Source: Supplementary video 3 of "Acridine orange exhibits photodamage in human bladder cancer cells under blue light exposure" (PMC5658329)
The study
Acridine orange (AO) is a dye that accumulates in acidic organelles and can act as a photosensitizer. The authors test what AO, blue light, and the two combined do to human bladder cancer lines (5637, T24) and to an immortalized uroepithelial line (SV-Huc-1).

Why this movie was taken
It is one of three matching movies, one per cell line; this one shows T24, as labelled in the frames. Left panel: control cells without the treatment. Right panel: AO-PDT cells, stained with 1 µg/ml AO for 30 min, exposed to blue LED light for 30 s, then given fresh medium. Greyscale live imaging in a CytoSmart system; no fluorescent marker is shown. Both panels were filmed for 36 h, with images every 15 min according to the methods, and synchronized into one video. The exact time per video frame is not given; there is no printed clock or scale bar.

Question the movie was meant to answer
How do the morphology, number and coverage of T24 cells compare over time with and without AO-PDT?

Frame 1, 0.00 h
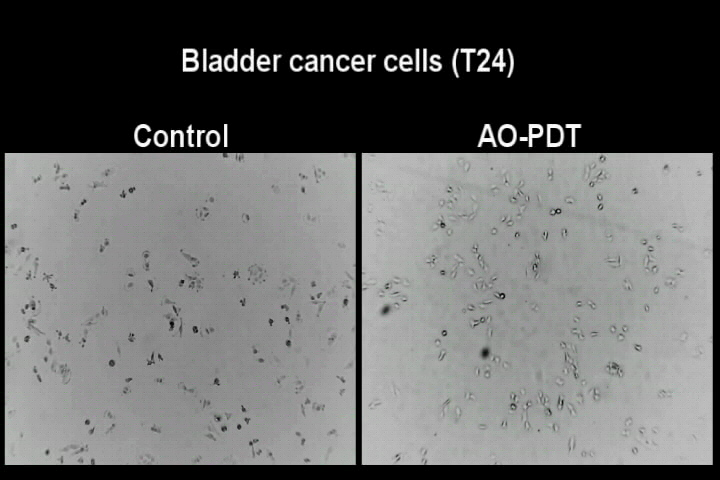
T24 cells come from a high-grade human bladder carcinoma and carry an activated HRAS. In culture they grip the plastic through integrin adhesions, spread with actin-rich protrusions, crawl, round up to divide and gradually cover free surface. The treatment targets their acidic compartments: AO is a weak base that crosses membranes uncharged and becomes trapped by protonation, mainly in lysosomes, where blue light can make it generate reactive oxygen. In other cells, such damage makes lysosomes leak and can lead to death. The movie asks whether treated cells can still hold their shape, divide and fill space; it cannot show the dye, oxidants or lysosomes.

Both populations start sparse, with ample bare substrate for growth. Control cells are a mix of elongated or spread cells, compact rounded ones and a few loose clusters. The treated cells are at least as numerous and are mostly short spindles or ovals with scattered round cells, so treatment has not visibly emptied the field. The rounded cells could be mitotic, weakly attached or injured; one frame cannot separate these. Focus and illumination differ between panels, so darker cells in the control should not be read as sicker cells.

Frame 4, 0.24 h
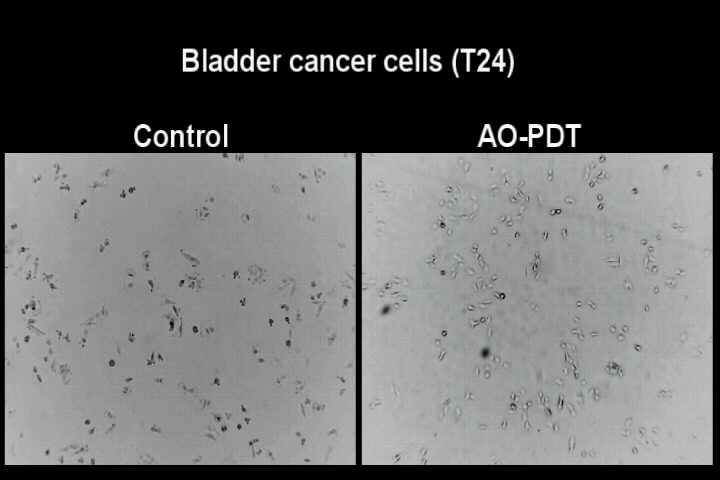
Neither T24 population visibly changes over this quarter of an hour: the same cells keep their positions and outlines, with no division, spreading or detachment in either panel. With images taken only every 15 min, these frames may largely repeat a single exposure, so the stillness does not show that the cells have stopped moving.

The treated cells therefore show no sign so far of abrupt lysis or mass release from the plastic; their spindles and ovals remain attached, and the round cells stay round. That does not mean they escaped injury. Light-generated singlet oxygen lasts only microseconds or less in cells, but the damage it leaves in membranes and proteins can take hours to alter adhesion, division or survival. The round cells also remain ambiguous, because mitotic rounding usually lasts longer than this interval.

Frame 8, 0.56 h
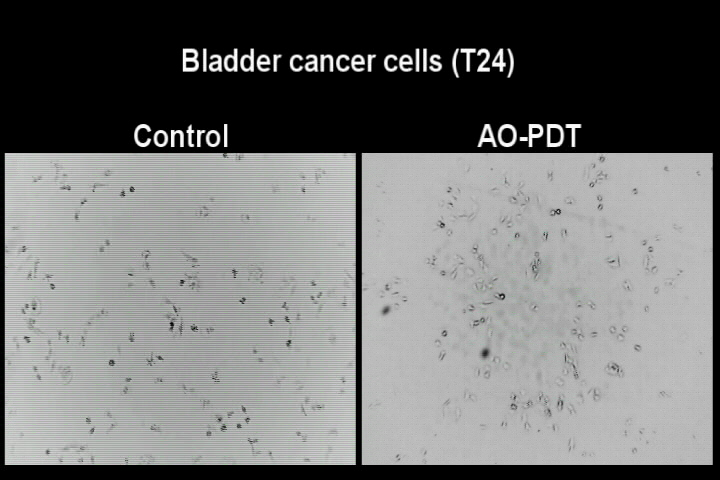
Both T24 populations remain attached and nearly stationary, and neither gains nor loses cells in any clear way. In the control, one compact cell beside a dark neighbour takes on a rounder outline early in the interval and keeps it. Retraction of its adhesions while actomyosin tension stiffens the cortex could produce this, either on entry into mitosis or because its grip is weak. No division follows yet, and a single cell this small could also look rounder through a slight focus change.

Treated cells keep their spindle, oval and round shapes at the same sites, so the half hour still brings no mass rounding, blebbing or release. Their faint peripheral neighbours fade because the image brightens, and the control's paler, striped cells at the end reflect a capture artefact; neither is evidence of lysis. Any photodamage has therefore not visibly broken adhesion across the population, though injured lysosomes or mitochondria could still be present in cells that look intact.

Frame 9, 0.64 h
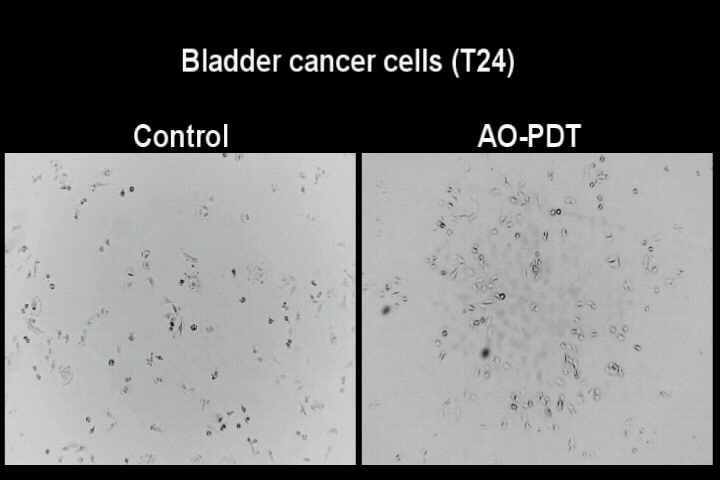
Control T24 cells are already crawling, whereas treated cells are not. A new exposure replaces the striped, mixed one here, and compared with a quarter of an hour into the film about a third of the control cells have shifted or reshaped slightly, against fewer than a tenth of treated cells. The shifts are a small fraction of a cell width, as expected from short cycles of protrusion and retraction. The sharper control cells reflect the end of the striping and did not suddenly spread.

The clearer view also shows how mixed the control population is. Some cells lie flat in small colonies with thin margins, which implies established adhesions. Others are spindles with tapered ends, as in polarized, crawling cells. Several compact, dark cells carry short points or knobs, and one beside the central cluster has a lobed outline. The points may be retraction fibres or early protrusions, and the lobes may be blebs or a tight clump of cells. Compact shape is therefore not specific to photodamage, because untreated cells have it too.

Treated cells keep their spindle, oval and round forms at the same sites, so AO-PDT has caused no visible collapse or detachment, but it may already have slowed protrusion.

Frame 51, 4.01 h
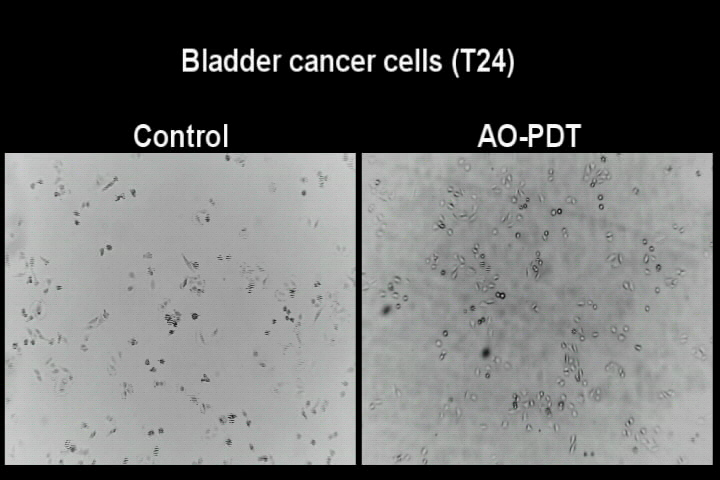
The two T24 populations now differ clearly in motility. Control cells crawl: between 0.64 and 4.01 h spindles and compact cells shift and change neighbours around the central cluster, almost none keeping its exact place, and a long spindle lies extended near the upper-left group. This fits continuing cycles of actin protrusion, adhesion and rear retraction. Some compact cells sit in close pairs, possibly after division, but I cannot trace their parents.

Most treated cells, more than four in five, stay within a fraction of a cell width, and several spindles shorten into ovals or rings, gradually rather than in one wave. AO-PDT has probably impaired protrusion and adhesion turnover, perhaps through oxidative damage or lost energy supply, though the movie cannot identify the target. Near the centre, a paler oval that already lay against a dark round cell rounds up by about 2.8 h, so the doublet they form is not a division. Just below it, a bright-centred ring turns into a dark compact body by about 4 h, perhaps an early sign of failure.

Treated cells remain attached without mass loss. The darkening background makes peripheral cells easier to see, so their apparent increase is not proliferation.

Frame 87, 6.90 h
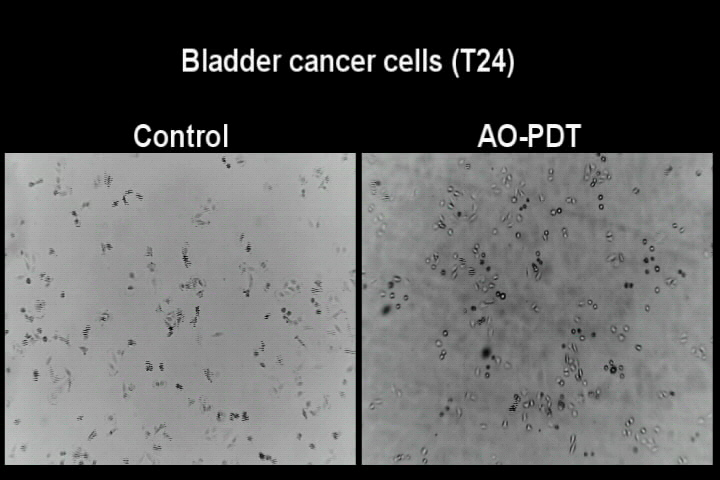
Treated T24 cells are now failing individually rather than as one wave. Ovals with bright centres become compact dark bodies: two left of centre and members of a trio in the upper group within one exposure, at about 4.0 to 4.2 h, a small clump lower right between about 5.45 and 5.93 h, and others singly up to 6.90 h. Each switch is quick, yet it occurs in place and the dark state persists. The cells have probably contracted and condensed as they die, though rounding out of focus could also darken them. Such staggered timing would fit cell-to-cell differences in AO load or antioxidant capacity, with slow damage downstream of lysosomes or mitochondria. The movie cannot distinguish apoptosis from necrosis. Most treated neighbours still keep their shape and position, and no mass detachment follows.

Control cells meanwhile probably divide. Above the central cluster, a cell beside a tapered neighbour rounds up by 4.17 h, is a touching pair by 4.49 h and spreads again soon after. An isolated round cell right of the cluster becomes two bodies by 5.93 h that flatten by about 6.3 h, and large round cells in the cluster and the colony above it do the same. Rounding, splitting and re-spreading at one site fits mitosis, so compact shapes in the control are largely transient and often part of growth.

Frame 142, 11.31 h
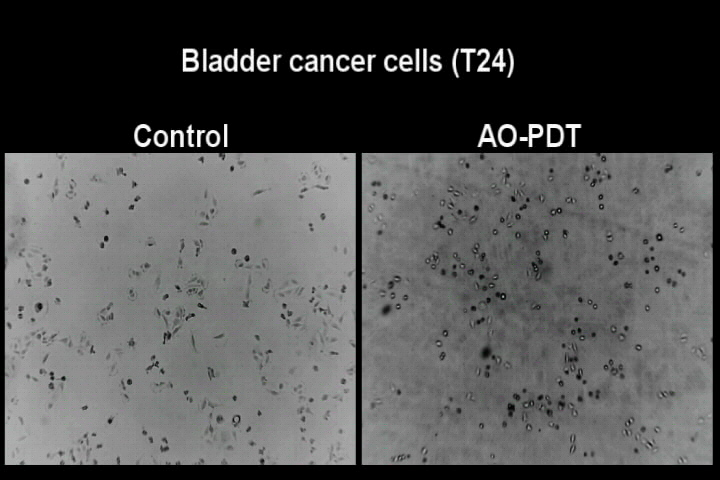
Death-like condensation is spreading through the treated T24 population, still cell by cell. Bright-centred ovals and short spindles become dark, compact bodies: a pair toward the right by 9.14 h, a clump in the lower group at about the same time, cells in the upper-left group by about 9.9 h, and more singly up to 11.31 h. None visibly recovers its earlier form, which makes transient mitotic rounding an unlikely explanation for most. Probably photodamage passes a point of no return at different times, as injured organelles fail to sustain ATP, ion balance or membrane integrity. The bodies stay where the cells stood, so loss of function precedes loss from the plastic, and cell number alone would underestimate injury.

Control cells keep moving and multiplying. In the lower right, one dark round cell becomes a touching pair by about 8.0 h that lies flat by 8.7 h, and another nearby splits by about 8.3 h; rounding, splitting and re-spreading in this order fits division. More flat, angular cells and spindles now lie around the centre and left side, and about a third more cell bodies can be counted than at 6.90 h, although clearer imaging exaggerates that gain.

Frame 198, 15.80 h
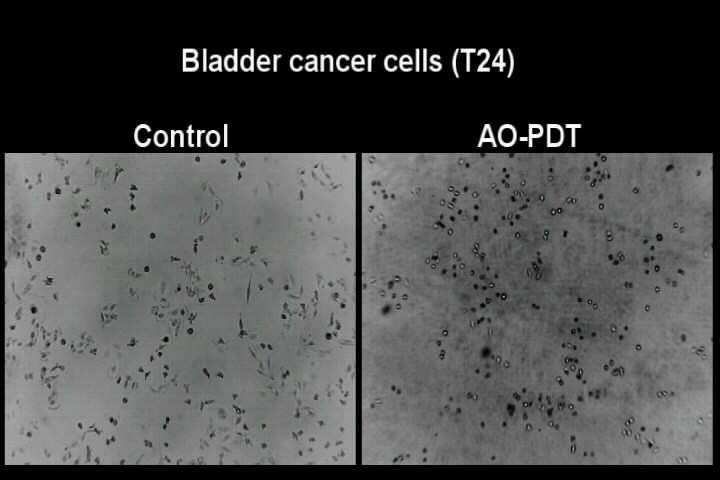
Control T24 cells now probably complete a division that can be followed. Below and right of the central cluster, an irregular cell rounds up by 12.83 h, is still round at 13.55 h, lengthens by 14.27 h, begins to spread by about 14.8 h and has become two separate dark cells by about 15.4 h. This sequence fits mitotic rounding followed by cytokinesis, though its lobed starting shape leaves open a touching pair that moved apart. A dark round pair in the upper left separates and re-spreads as a small group, so rounding here is reversible. The control field looks fuller, by roughly a fifth in countable cells since 11.31 h, with division and migration both contributing.

Treated cells show no comparable recovery, and condensation continues: between about 11.3 and 13 h more ovals in the upper group and the chain left of centre turn dark, and others follow singly. The bodies keep their places, with no convincing division or colony spreading. A few vary in darkness, so darkness alone is a weak marker of death. Persistent immobility is stronger evidence of lost cytoskeletal function, probably with death in many cells. They remain on the plastic, so cell counts would still hide the damage.

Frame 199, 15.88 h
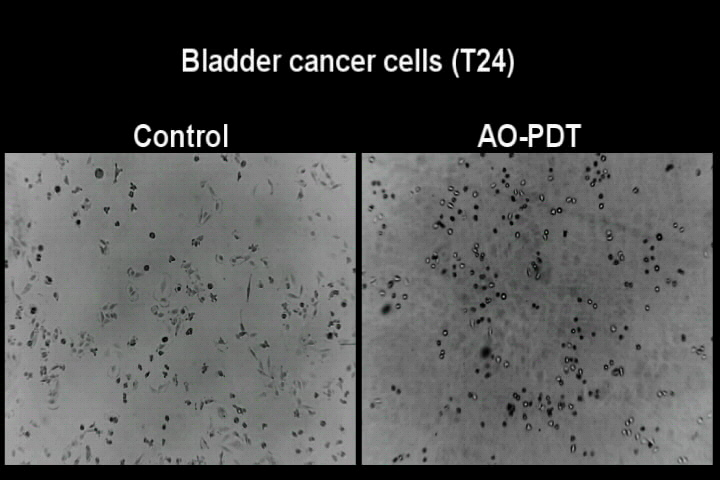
Neither T24 population changes its overall state over these five minutes, which is less than one exposure gap, but one control cell stands out. In the upper-left group, a large round cell with a distinct rim now lies where only faint, flattened or elongated outlines were visible. A spread cell may have rounded up for mitosis by releasing adhesions and stiffening its actomyosin cortex; its size, greater than most of the compact dark cells nearby, fits that better than shrinkage. A loose cell drifting into place would look similar, and division is not yet visible. Neighbouring spindles and colonies otherwise keep their arrangement.

Treated cells hold the same positions and forms, both the bright-centred ovals and the dark bodies, with no new condensation, recovery or detachment. The smoother background reflects changed striping, not a cellular response. So short an interval adds little to the evidence for lost motility, which rests on the preceding hours.

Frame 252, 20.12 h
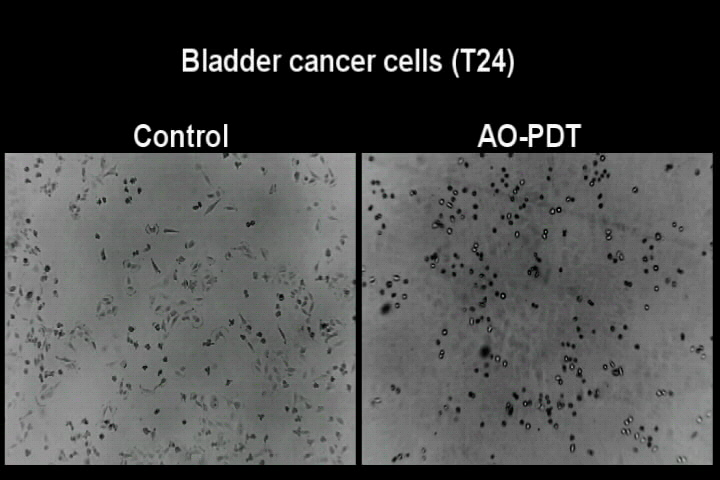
Control T24 cells keep cycling and spreading. The large rounded cell in the upper-left group stays round through 17.32 h, becomes a dark, paired clump by 17.96 h, then gives way to flatter outlines. This supports mitosis over a drifting cell, although I cannot follow both daughters. Above the central cluster, a dark compact cell shows two bodies by about 17 h and flattens by 17.32 h into a broad patch with two dark central bodies, which persists to 20.12 h. It may be two daughters re-spreading together, or a binucleate cell after failed cytokinesis. Flat cells also fill more of the central and lower-right colonies, so number and coverage rise, probably through both division and spreading.

Treated cells go on condensing: the remaining ovals of the central clump, a cell in the chain beside it, and two neighbouring ovals toward the lower right become dark bodies. Nearly all hold their places, but one dark body leaves a trio at about 19.6 h and drifts across bare plastic over the next exposures. It neither spreads nor crawls, so its grip has probably failed. Four hours without recovery, while controls round up and flatten again, strengthens the case for lasting cytoskeletal failure, though the remaining ovals cannot all be called dead.

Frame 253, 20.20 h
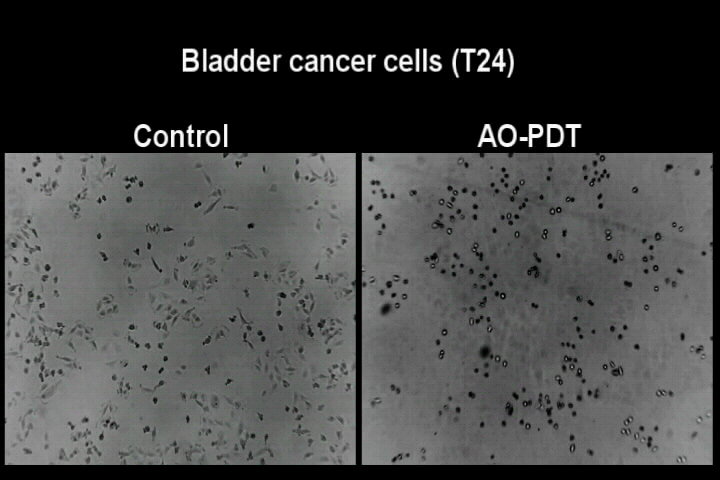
Control T24 cells reshape within this short step because a new exposure has replaced the last, so the change represents one imaging gap of crawling; about four in ten cells shift measurably. A spindle beside the broad patch with two dark bodies shortens and widens, as in rear retraction or a pause between protrusions. Right of the upper spindle group, two narrow outlines give way to one pale, flat patch, perhaps a re-spreading cell. A dark doublet above the central cluster draws into one compact body, so touching pairs need not be separating daughters. The broad patch has not resolved into two cells.

The treated image is also a new exposure, yet all but one of its cells keep their places, with no new condensation. The exception is the loose dark body, which moves about three of its own diameters across bare plastic without changing shape. Passive drift after detachment explains this better than crawling. That one body can drift while its neighbours do not suggests that the rest are still held to the plastic, while the contrast with the control again fits lost adhesion turnover and actin dynamics.

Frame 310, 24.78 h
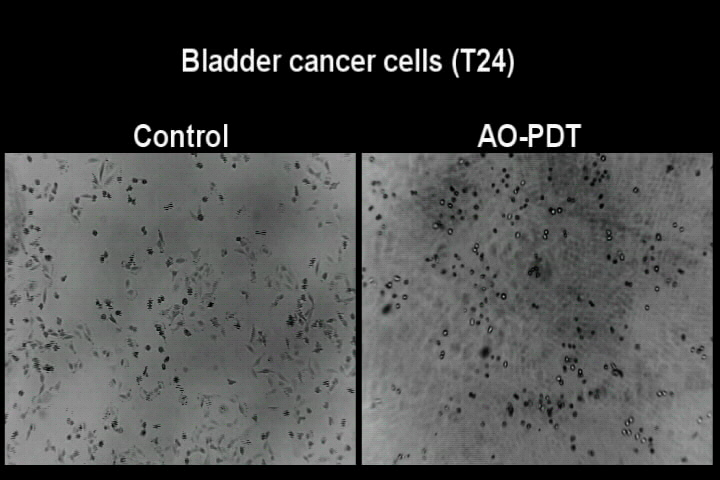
Control T24 cells are dividing in step within a small colony left of the central one. Beside it, a cell rounds up by 23.0 h, is a pair by 23.3 h and lies flat by 23.9 h. Three flat colony cells then round up by 24.2 to 24.5 h, and by 24.78 h their outlines show successive exposures mixed, as cells begin to split. Rounding within a stable island, where cells have not drifted in, fits mitotic entry, and the shared timing may reflect common ancestry. The broad patch with two dark bodies is no longer recognisable, its fate untraceable, while long, tapered cells extend in the upper-left group. About a tenth more cells can be counted than at 20.20 h, so the population is growing as well as moving.

Treated cells remain fixed. The one drifting body comes to rest against a bright-centred pair at about 20.8 h and stays there. Several bodies in the central chain become smaller or fainter; dead cells may be losing contents or fragmenting, but falling contrast could also produce this. The mottling that builds behind them from about 21 h is probably an out-of-focus effect such as condensation, not cells re-spreading. No treated cell convincingly divides or flattens.

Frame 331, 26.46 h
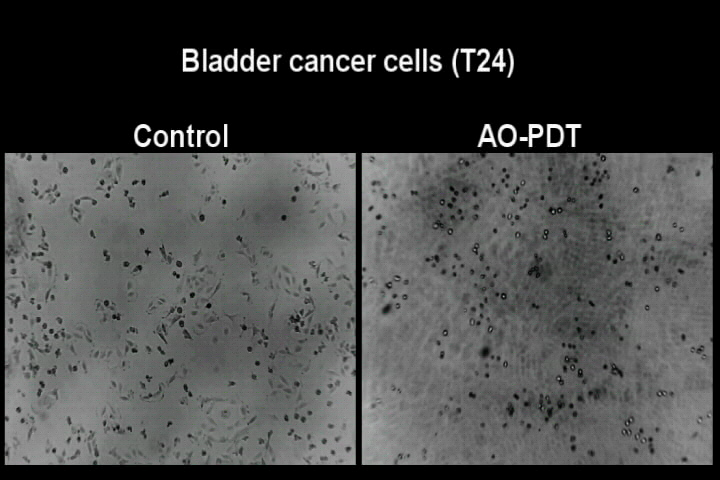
Control T24 cells are multiplying in the small colony left of the central one. The cells that had rounded there re-spread as flat neighbours by about 25.1 h, another round cell becomes a touching pair by 25.4 h and flattens by 26.0 h, and two more have rounded by then, one of which has begun to split by 26.2 h. Rounding, splitting and re-spreading at one site, again and again, is strong evidence for division, and it enlarges the colony without cells migrating in.

Movement continues elsewhere in two ways. Flat cells and spindles reshape on the plastic, consistent with protrusion and rear retraction. By contrast, one dark, compact cell crosses bare substrate above and right of the central cluster. It travels several cell widths by about 25.7 h, then nearly stops, without visibly spreading, so rolling or drifting on weak adhesions fits better than crawling. Several large round cells also appear beside the central cluster, but none has divided yet.

Treated cells keep the same spacing and forms, with no recovery or mass release. Their immobility suggests that they are still held to the plastic as well as unable to crawl, perhaps by residual adhesions or oxidatively cross-linked protein, a guess this movie cannot test.

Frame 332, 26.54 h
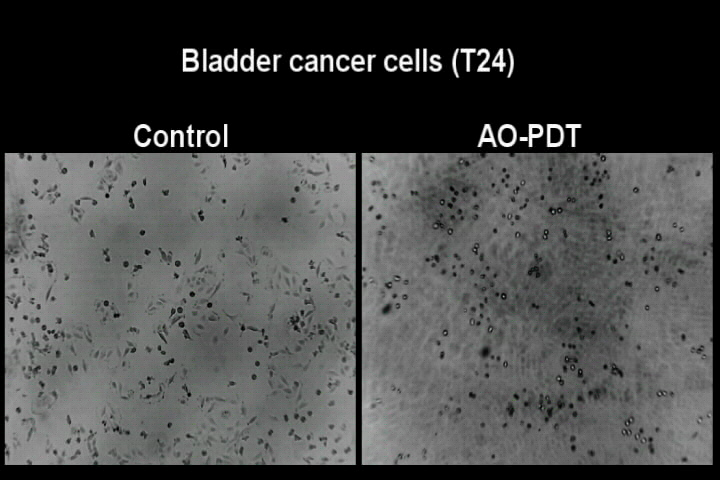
Control T24 cells probably complete cell cleavage in this short step. Up and right of the pair of spindles above the central cluster, a large, smooth, round cell becomes two touching dark bodies at the same spot. An actomyosin ring pinching a mitotic cell would do this between two exposures. It is a clear case because the starting cell was single, isolated and had stayed round at one site for well over an hour, though a lobed, blebbing cell could look similar until the two halves separate and re-spread. Other large round cells around the central cluster stay round, as expected if they are still in mitosis, but none has divided yet.

Flat cells near the upper edge shorten and regroup, and a spindle reaches away from a dark cell right of the central cluster, so protrusion and retraction continue alongside division.

Treated cells keep the same ovals, dark bodies and spacing even though their image is also a new exposure: essentially none shifts, while almost a fifth of control cells do. Their stillness is therefore real, and fits lost protrusion rather than a repeated picture.

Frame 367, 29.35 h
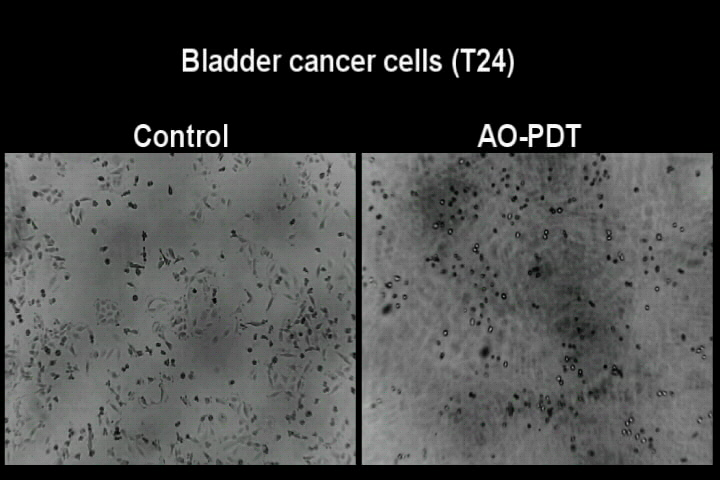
Control T24 cells beside the central colony divide almost in step. Two large round cells at 26.9 h become a row of four dark bodies by 27.2 h, and a third round cell and its neighbour below them open into flat, paired cells at the same time. All have re-spread by about 28.3 h, adding cells to the edge of a colony that was already flat in its middle. In the smaller colony to the left, the last round cell splits by about 27.3 h, and the island then lies as a mosaic of a dozen or so flat cells. Cleavage followed by renewed integrin adhesion explains both, and the pair that formed above the central cluster also flattens at its own site, which confirms that division. Number and coverage therefore rise together, though a few cells stay round and others keep crawling.

Treated cells keep the same positions through nearly three hours, with no division, re-spreading or release. A few bright-centred cells in the upper group darken at about 28 to 29 h, so failure is not quite complete, although background shading drifts across them and changes how clearly bodies show. The lasting difference is that control rounding is reversible and productive, whereas treated cells do not recover.

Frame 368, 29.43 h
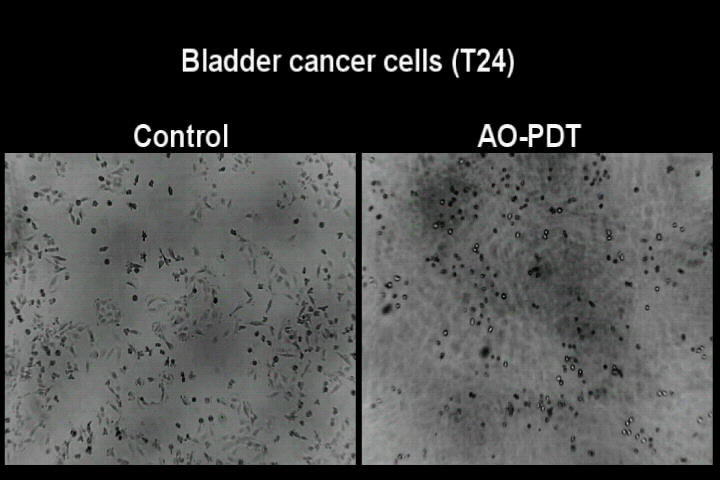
Treated T24 cells stay put even though this step brings a new exposure. The shading behind them changes, while ovals, doublets and dark bodies keep the same spacing and outlines, so their stillness here is not just a repeated image. Blurred dark patches around the lower chain thin out without any body clearly leaving, which fits changing out-of-focus material or condensation rather than cells lysing or re-spreading. Cells that neither crawl nor drift are probably still held to the plastic by residual adhesions or cross-linked protein, without working protrusion.

Control cells make small adjustments, with about one in five shifting measurably. The dark, round cells on bare substrate left of the upper spindle group hold their places, so roundness alone does not mean a cell is loose. Elongated dark cells nearby change more: a short spindle draws into a compact body and thin tapered cells lose their points, as expected when protrusions retract. The central colony and the left island stay flat, so the adhesions rebuilt after division are holding. No new division is visible.

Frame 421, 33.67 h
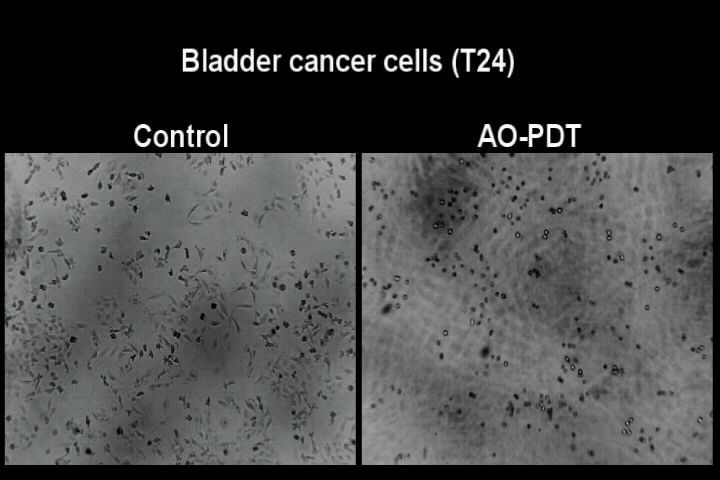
Control T24 cells keep converting to the flat, adherent state while some still divide. The small group above the central colony opens into broad, pale cells with long curved margins, and similar arcs form among the spindles to its right by 32.95 h, consistent with wide lamellae advancing onto bare substrate. At the lower left edge of the central colony, a large round cell at 33.3 h is two touching dark bodies by 33.67 h, probably a cleavage. The left island loosens and pales as its cells spread or move apart. Coverage therefore rises through both spreading and division.

Two dark, round cells on the central colony stay round from about 30.9 to 33.67 h and draw closer together. That is long for normal mitosis, so they are probably weakly attached, injured or delayed in division; not every large round control cell is about to divide.

Treated cells keep their spacing and still do not spread, divide or detach en masse over four hours. A bright-centred pair left of centre darkens between about 30.1 and 30.6 h, one of the latest failures. The shading shifts but the bodies stay put, so the loss of motility persists beyond 33 h.

